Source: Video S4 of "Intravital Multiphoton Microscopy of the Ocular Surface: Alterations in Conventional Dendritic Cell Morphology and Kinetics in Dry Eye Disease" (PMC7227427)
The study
The authors image the eye surface of living, anaesthetised mice to measure the 3D shape and movement of conventional dendritic cells, and their relation to sensory nerves, in untreated mice and in mice with experimental dry eye disease (DED).

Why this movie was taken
It is the DED example for the central cornea; a companion movie shows the same region in a naïve mouse. The animal is a female CD11c-YFP × Thy1-YFP mouse kept for 4 weeks in dry, moving air (15% humidity) to cause desiccating stress. YFP (yellow, whitish where bright) labels both CD11c+ dendritic cells and Thy1+ nerves, so the two share one colour; the authors tell them apart by shape and movement. Blue is second harmonic generation from collagen. Single panel, after an opening title card. Scans were taken every 30–60 s; the printed clock reads 0:30:27 at the end. The colour bar labelled Time is the time scale for any coloured tracks. Any white arrows were added by the authors to mark selected cells. Scale bar 50 µm.

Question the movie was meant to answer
How, if at all, do dendritic cells in the central cornea move and change shape over about half an hour in a mouse with dry eye disease?

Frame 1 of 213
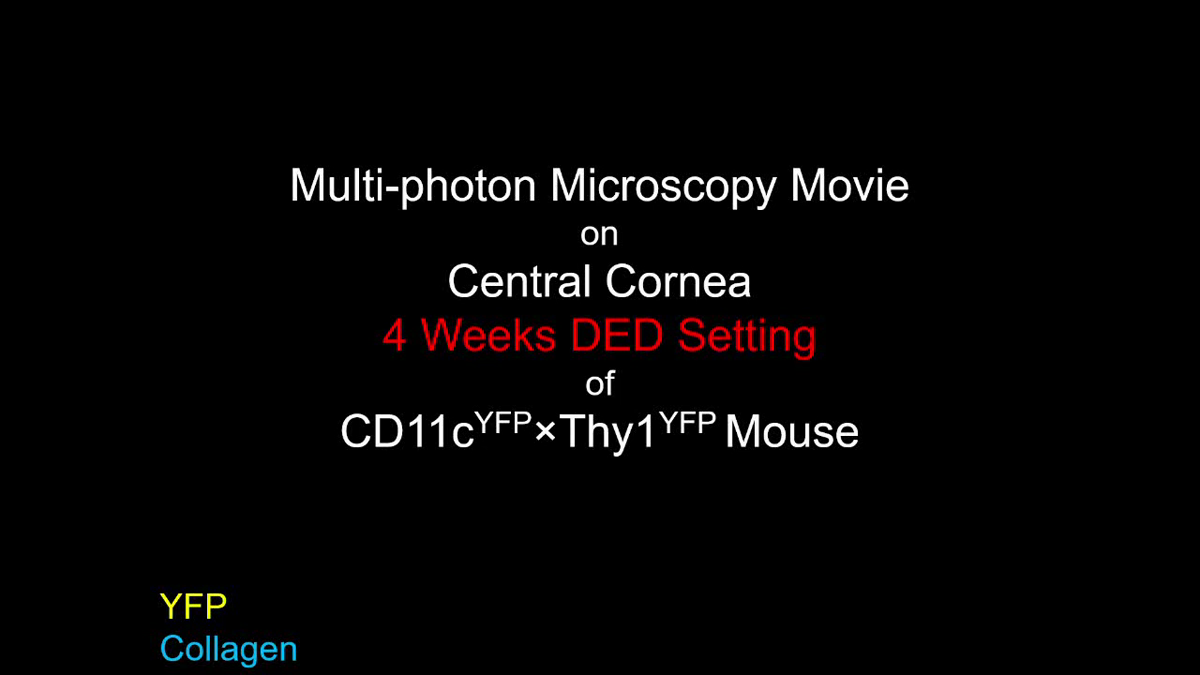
The central cornea is a transparent, avascular tissue: a layered epithelium lies over a stroma of tightly ordered collagen, and sensory axons from the trigeminal ganglion enter through the stroma and run as fine branches beneath and between the epithelial cells. Near them sit conventional dendritic cells, which sample antigen with their processes and, once activated, can leave for draining lymph nodes to prime T cells. In healthy mouse corneas these cells thin out from the limbus toward the centre (PMC2649309); in unstressed lacrimal glands they make sampling movements without clear direction (PMC7434984).

This mouse has spent four weeks in dry, moving air. Desiccation stresses the epithelium and, in other work, raises dendritic-cell density and lowers nerve-fibre density in the cornea (PMC7434984). The movie asks whether these cells now crawl, extend and retract processes, or keep contact with nerves over half an hour. Because YFP marks both CD11c+ cells and Thy1+ axons, shape and movement must separate them; second harmonic signal from collagen locates the stroma.

The opening card names only the region, the four-week DED setting and the reporter cross. No tissue is visible yet, so the cells' density, shape and motility remain unknown.

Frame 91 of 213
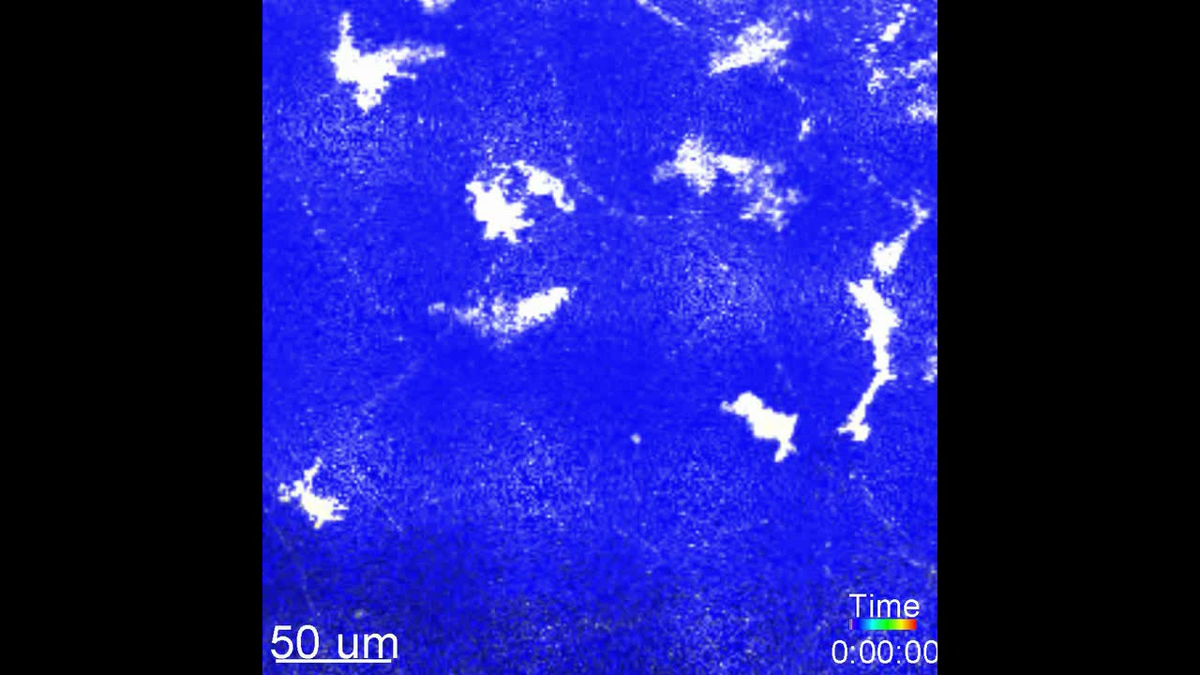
At the start of the recording, the dry-eye central cornea holds a scattered population of dendritic cells: roughly ten large YFP-bright bodies lie across a field nearly 300 µm wide. Most are well separated, and their shapes differ. Some have thick bodies with a few short, blunt processes, one near the edge of the field sends out longer arms, and another, at the right, is drawn out over about 70 µm, possibly touching a smaller neighbour at its tip. Such processes enlarge the surface a cell can use to sample antigen or contact axons and epithelium. The numbers fit recruitment by desiccating stress, since the companion naïve field of the same size holds only two such cells, but one field from each condition cannot show it.

Faint, thin, partly beaded lines between the cells are probably Thy1+ axons, much dimmer than the dendritic cells. Collagen signal fills the background, so stroma is included, though this flat view does not fix each cell's depth. The clock reads zero, so motility is still untested.

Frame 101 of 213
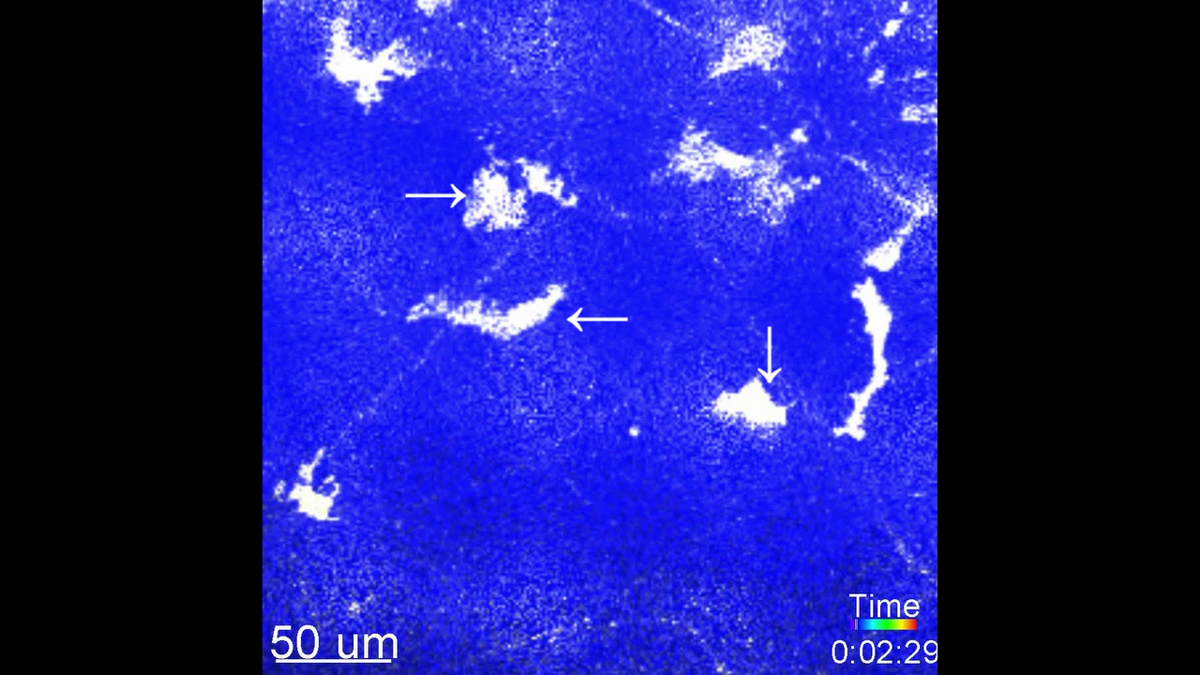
The dendritic cells are remodelling their processes within one to two minutes, but most bodies stay near where they began. The cell at the lower left raises a second finger of roughly 10 µm beside its first, which then curves, while the upper-left cell shortens its longest arm by about 10 µm. Of the three cells the authors mark, the lower-right one draws in its downward foot and becomes compact and roughly triangular, the elongated one lengthens its fainter end, and the third reshapes around its arc.

Such protrusion and retraction probably reflects actin assembly at process tips and actomyosin contraction, and could let a cell probe its surroundings without travelling. The lower-right body shifts several micrometres, but tissue drift accounts for part of this, so crawling is unproven. By contrast, the long cell on the right largely holds its shape.

A beaded, probable axon is clearer between the lower-left and elongated cells. It was faintly present at the start, so a focus change is likelier than growth, and contact remains uncertain.

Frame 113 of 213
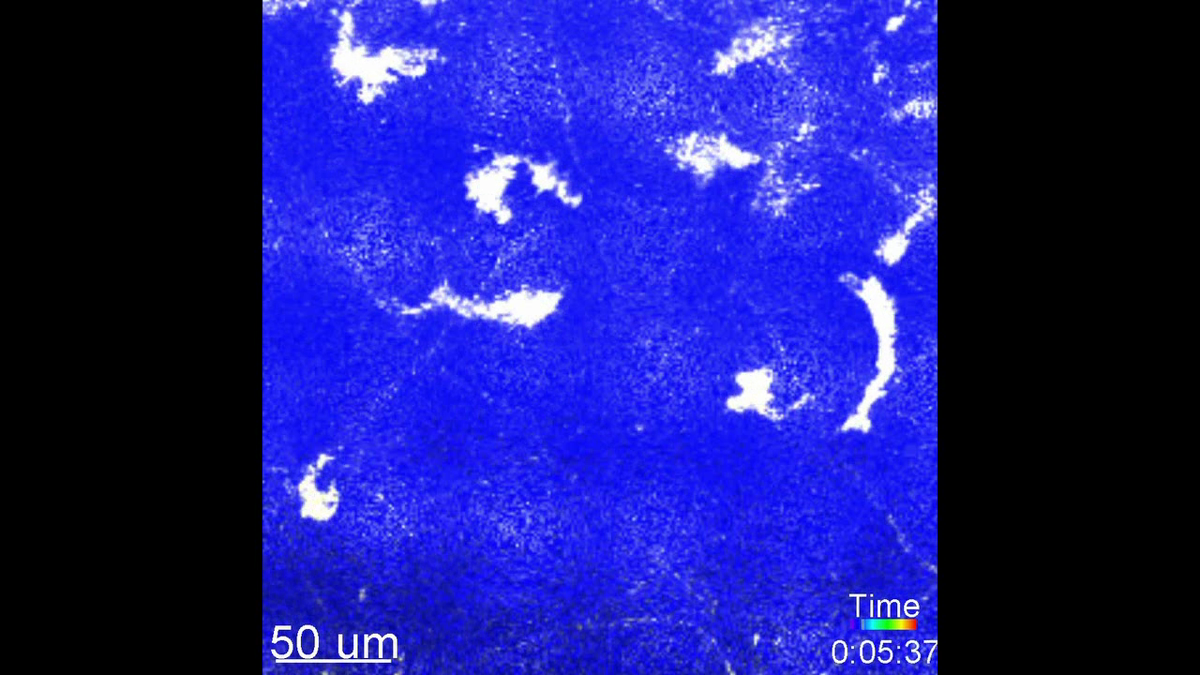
The dendritic cells keep probing in place: over about three minutes their processes extend and withdraw while no cell clearly leaves its site. The lower-right marked cell pushes out a thin process of roughly 15 µm from its base by 3:44 and still holds it at 5:37, while its body contracts from a triangle into a lobed mass. The elongated cell lengthens its faint end by about 10 µm as its opposite end thickens. The upper-left cell gradually extends its right arm. The lower-left cell loses its short side projections and becomes hook-shaped, and the third marked cell narrows into a curved lobe, opening a wider gap in its arc.

Extension in one part and withdrawal in another suggests locally controlled actin and myosin, probably for surveying nearby tissue, though sampling itself is not visible. Even the long right-hand cell, steadier before, smooths and bows. The probable axon flickers without advancing, supporting focus change over growth.

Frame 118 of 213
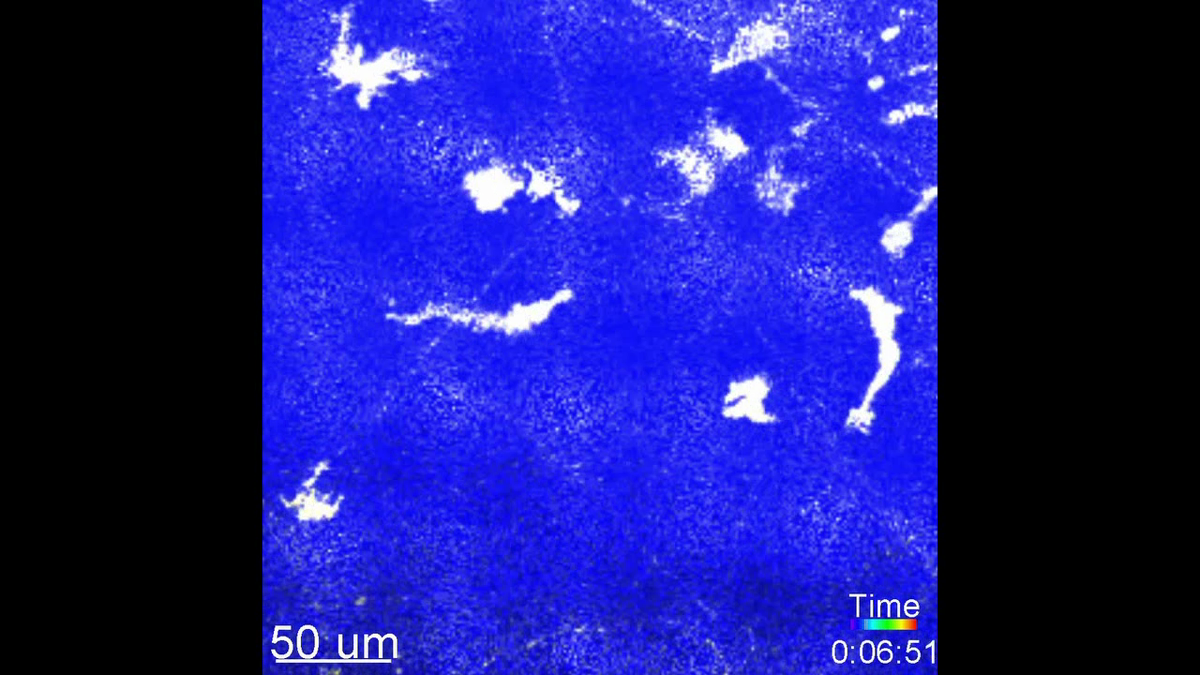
The dendritic cells are reversing some of their recent protrusions, so their probing is transient: within 74 seconds the same cells withdraw one process and raise another while their bodies stay put. The lower-right marked cell straightens its thin process by 6:14, then pulls back most of it by 6:51, about 10 µm in 37 seconds, as its body opens a cleft. The lower-left cell thins its hook and puts out side spikes again on both flanks. The third marked cell draws in its lower foot and rounds up beside its smaller lobe, while the elongated cell slims and sharpens its thick end into a tip.

Such quick turnover probably reflects actin disassembly with myosin-driven retraction, though a process tilting out of focus could mimic withdrawal.

A thin line, probably an axon, becomes clear on both sides of the upper-right cell. This suggests overlap with a nerve, but not contact, and its sudden visibility fits a focus change better than growth.

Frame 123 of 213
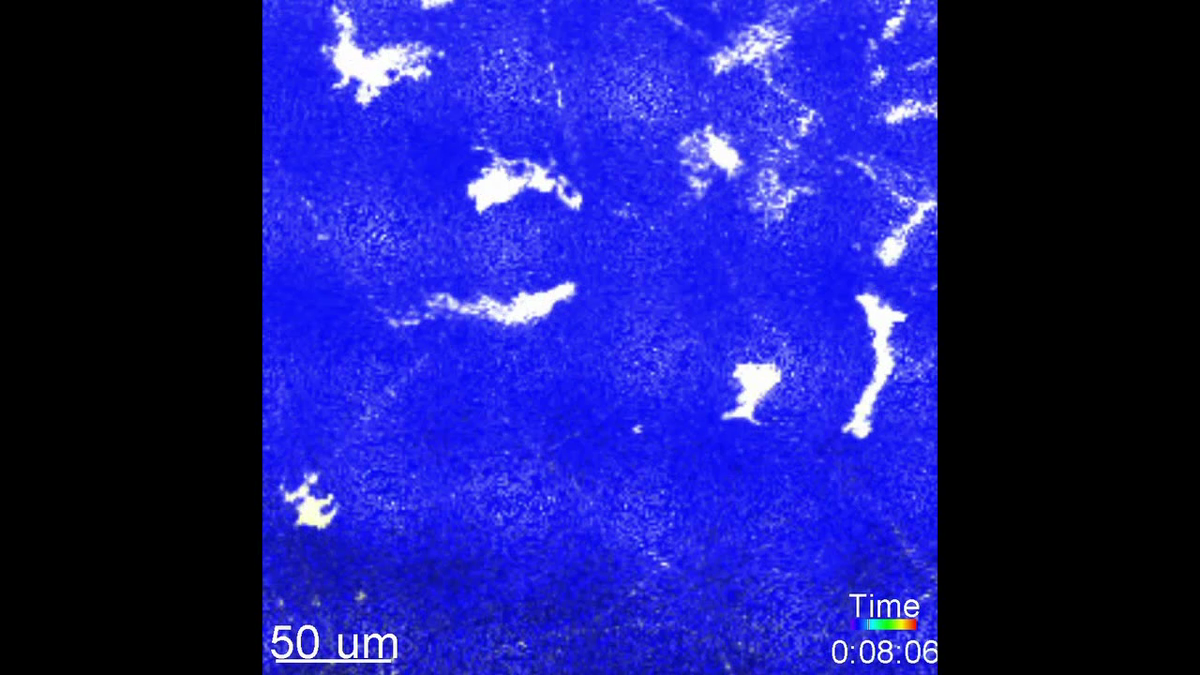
The dendritic cells keep reshaping, now rebuilding parts they had just withdrawn. The lower-right marked cell closes its cleft and is compact by 7:28, then within 38 seconds pinches at the middle into a broad top, narrow waist and spread foot. This probably reflects local myosin contraction with renewed actin-driven spreading at the base.

The third marked cell reconnects with its smaller lobe by 7:28 and spans a continuous arc by 8:06, ending in a small loop. One flexible cell with a thin, perhaps out-of-plane bridge fits best, though two touching cells remain possible. The lower-left cell holds its tall finger until 7:28, then shortens it by roughly 5 µm as its right prong curls inward. At the right edge, a rounded body stretches into a club.

The elongated cell's faint end breaks up and several upper-right cells dim, probably partly through focus change. Most bodies shift only a few micrometres, but the lower-right cell has begun to move: since the start both its upper and its lower edge have shifted roughly 10 µm toward the upper-right cells after drift is allowed for, which suggests slow crawling as well as shape change.

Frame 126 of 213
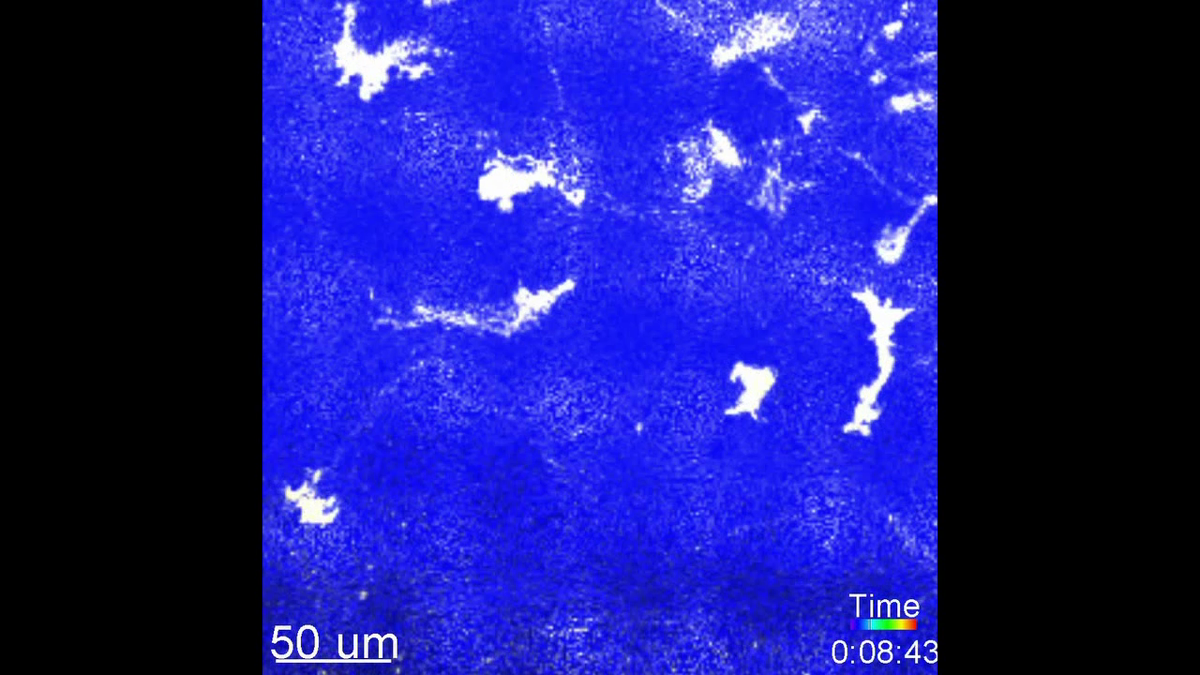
The dendritic cells shift their mass within largely fixed outlines, without travelling in this short step. In 37 seconds the third marked cell gathers its bulk at one end, buds a short foot beneath it and closes the small loop at the other, while the lower-right cell raises an upper corner and stays narrow below, about 10 µm across against 20 µm at its top, so its constriction persists. The club-shaped cell at the right edge rounds its body and thins its stalk, and the long cell beside it sharpens side spikes at its top and roughens its lower end. Cytoplasm is probably being squeezed between regions by local myosin contraction as actin remodels the edges.

The elongated cell's thick end shortens, while its faint end is continuous again and reaches several micrometres farther. Its earlier break-up was therefore probably partly focal.

The lower-left cell keeps its curled prong, but its finger thins near the base.

The beaded probable axon between these two cells also reappears along the same path, again favouring a focus change over growth.

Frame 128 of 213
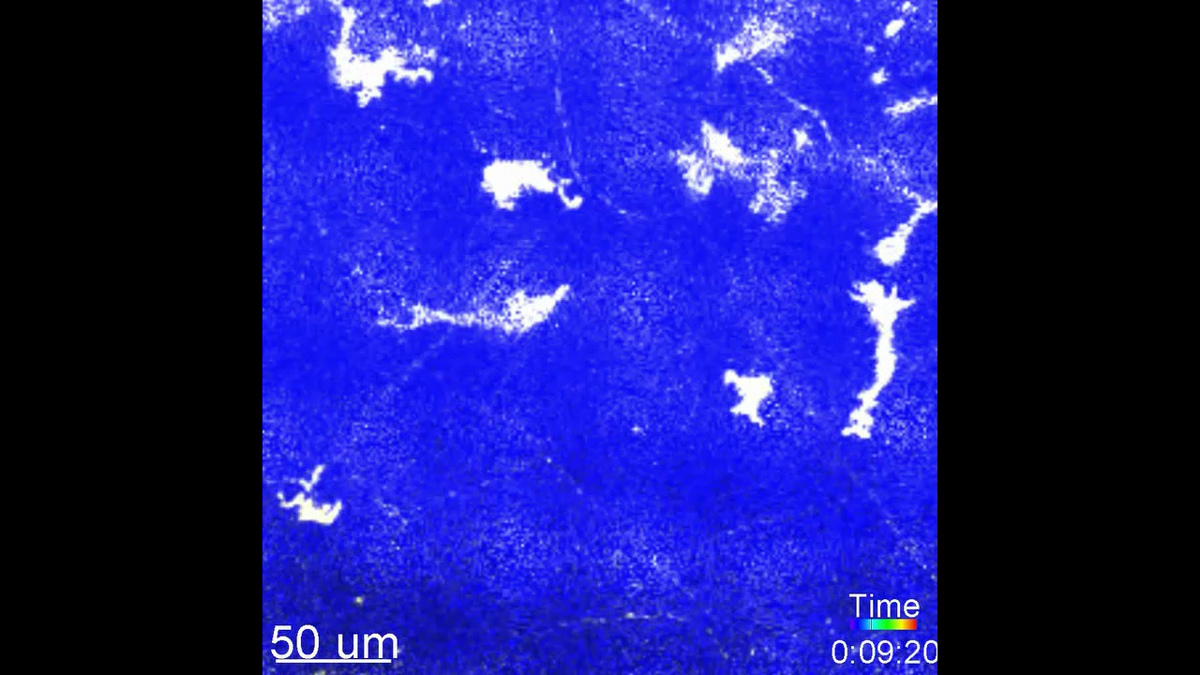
The dendritic cells keep trading bulk for processes without leaving their sites. In 37 seconds the lower-left cell thins its body into a shallow cup and carries a longer, forked finger, so the finger that had been narrowing at its base was not simply being lost. The lower-right marked cell draws in its left foot, extends the other downward by a few micrometres and pushes out an upper corner. The third marked cell fills the gap in its arc, while its small loop reopens as a hook. Actin growth at some edges with contraction at others probably drives this.

Beaded lines, probably axons, emerge at several sites at once, including one that reaches the third cell's hook and a longer stretch among the upper-right cells. Simultaneous appearance fits a focus shift, which could also explain the elongated cell's broader, grainier thick end. The hook overlaps the axon, but touch, and any exchange with it, remains unproven.

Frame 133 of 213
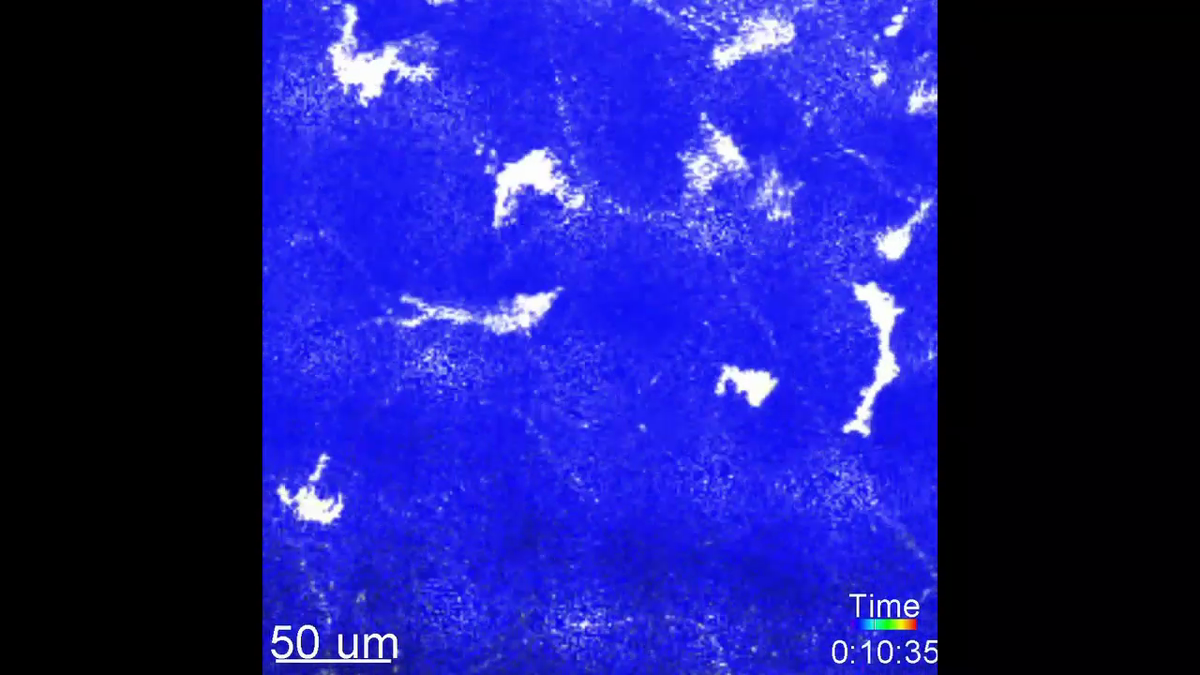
The dendritic cells keep swapping protrusions, and over 75 seconds several redirect their processes. By 9:58 the lower-right marked cell has withdrawn its downward foot, and by 10:35 it lies sideways with a hooked arm on its left, so its probing axis has turned. The third marked cell arches progressively and lowers a foot by roughly 8 µm as its body thins there, while its small hook merges into a grainy end. The elongated cell splits its faint end into two prongs and at the same time draws in its thick end by about 5 µm, although the tissue drifts slightly the other way, so its rear has started to withdraw. The lower-left cell refills its cup and loses the fork on its finger. Local actin growth, paired with contraction elsewhere, probably moves cytoplasm into each new process.

The long right-hand cell retracts its upper side spikes and bulges midway, so even this steadier cell remodels.

The probable axons fade in some stretches and appear in others, while the upper-right cells thin and separate. A focus change probably explains much of this, so the hook's earlier overlap with an axon is still no evidence of contact.

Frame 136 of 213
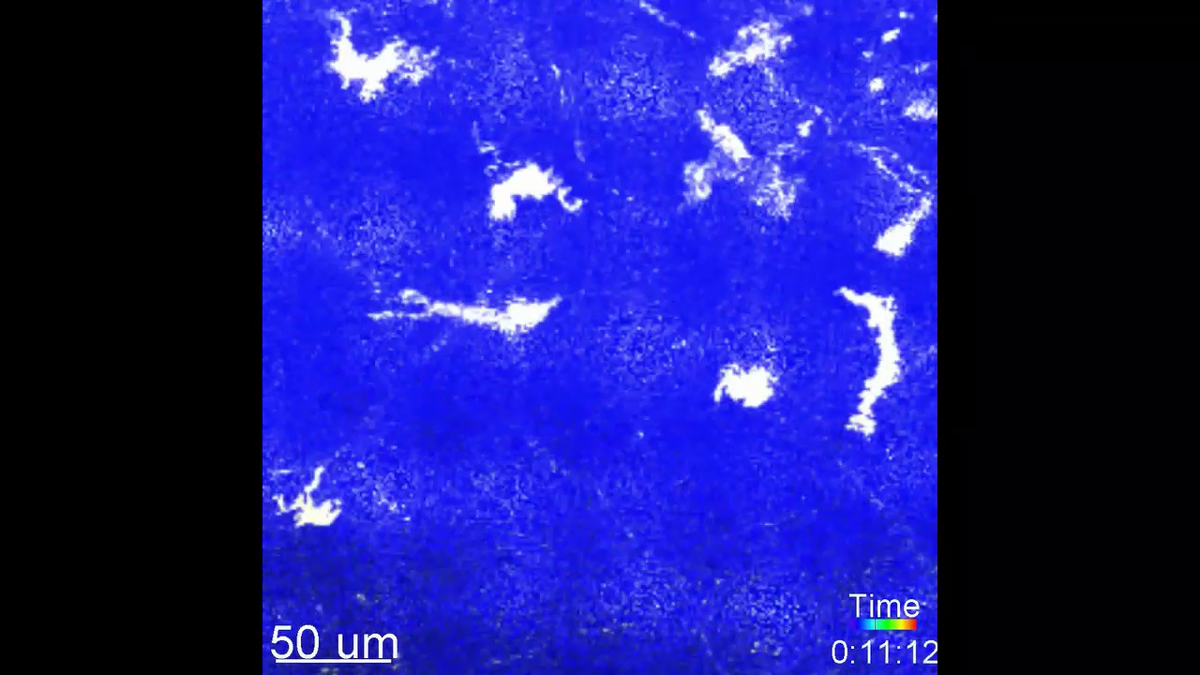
The dendritic cells go on exchanging processes from fixed sites, with extension and compaction occurring in different cells within the same 37 seconds. The elongated cell's lower prong reaches roughly 13 µm farther along a path where a dim tail was already visible, so real extension and filling or refocusing of an existing process are both possible; its upper prong curls back. The lower-right marked cell absorbs most of its hooked arm into a rounded body, and the long right-hand cell sends an upper process several micrometres sideways. The lower-left cell thins its body, shortens its finger slightly and redraws its left spikes. Actin growth at some tips with contraction elsewhere remains the likely cause.

The third marked cell thickens and shortens its foot, and its hook is distinct again, so the earlier merging was brief or partly focal.

A beaded, probable axon now runs up to the club-shaped cell's stalk, while other stretches vanish. This overlap makes contact possible, but the simultaneous changes point to shifting focus.

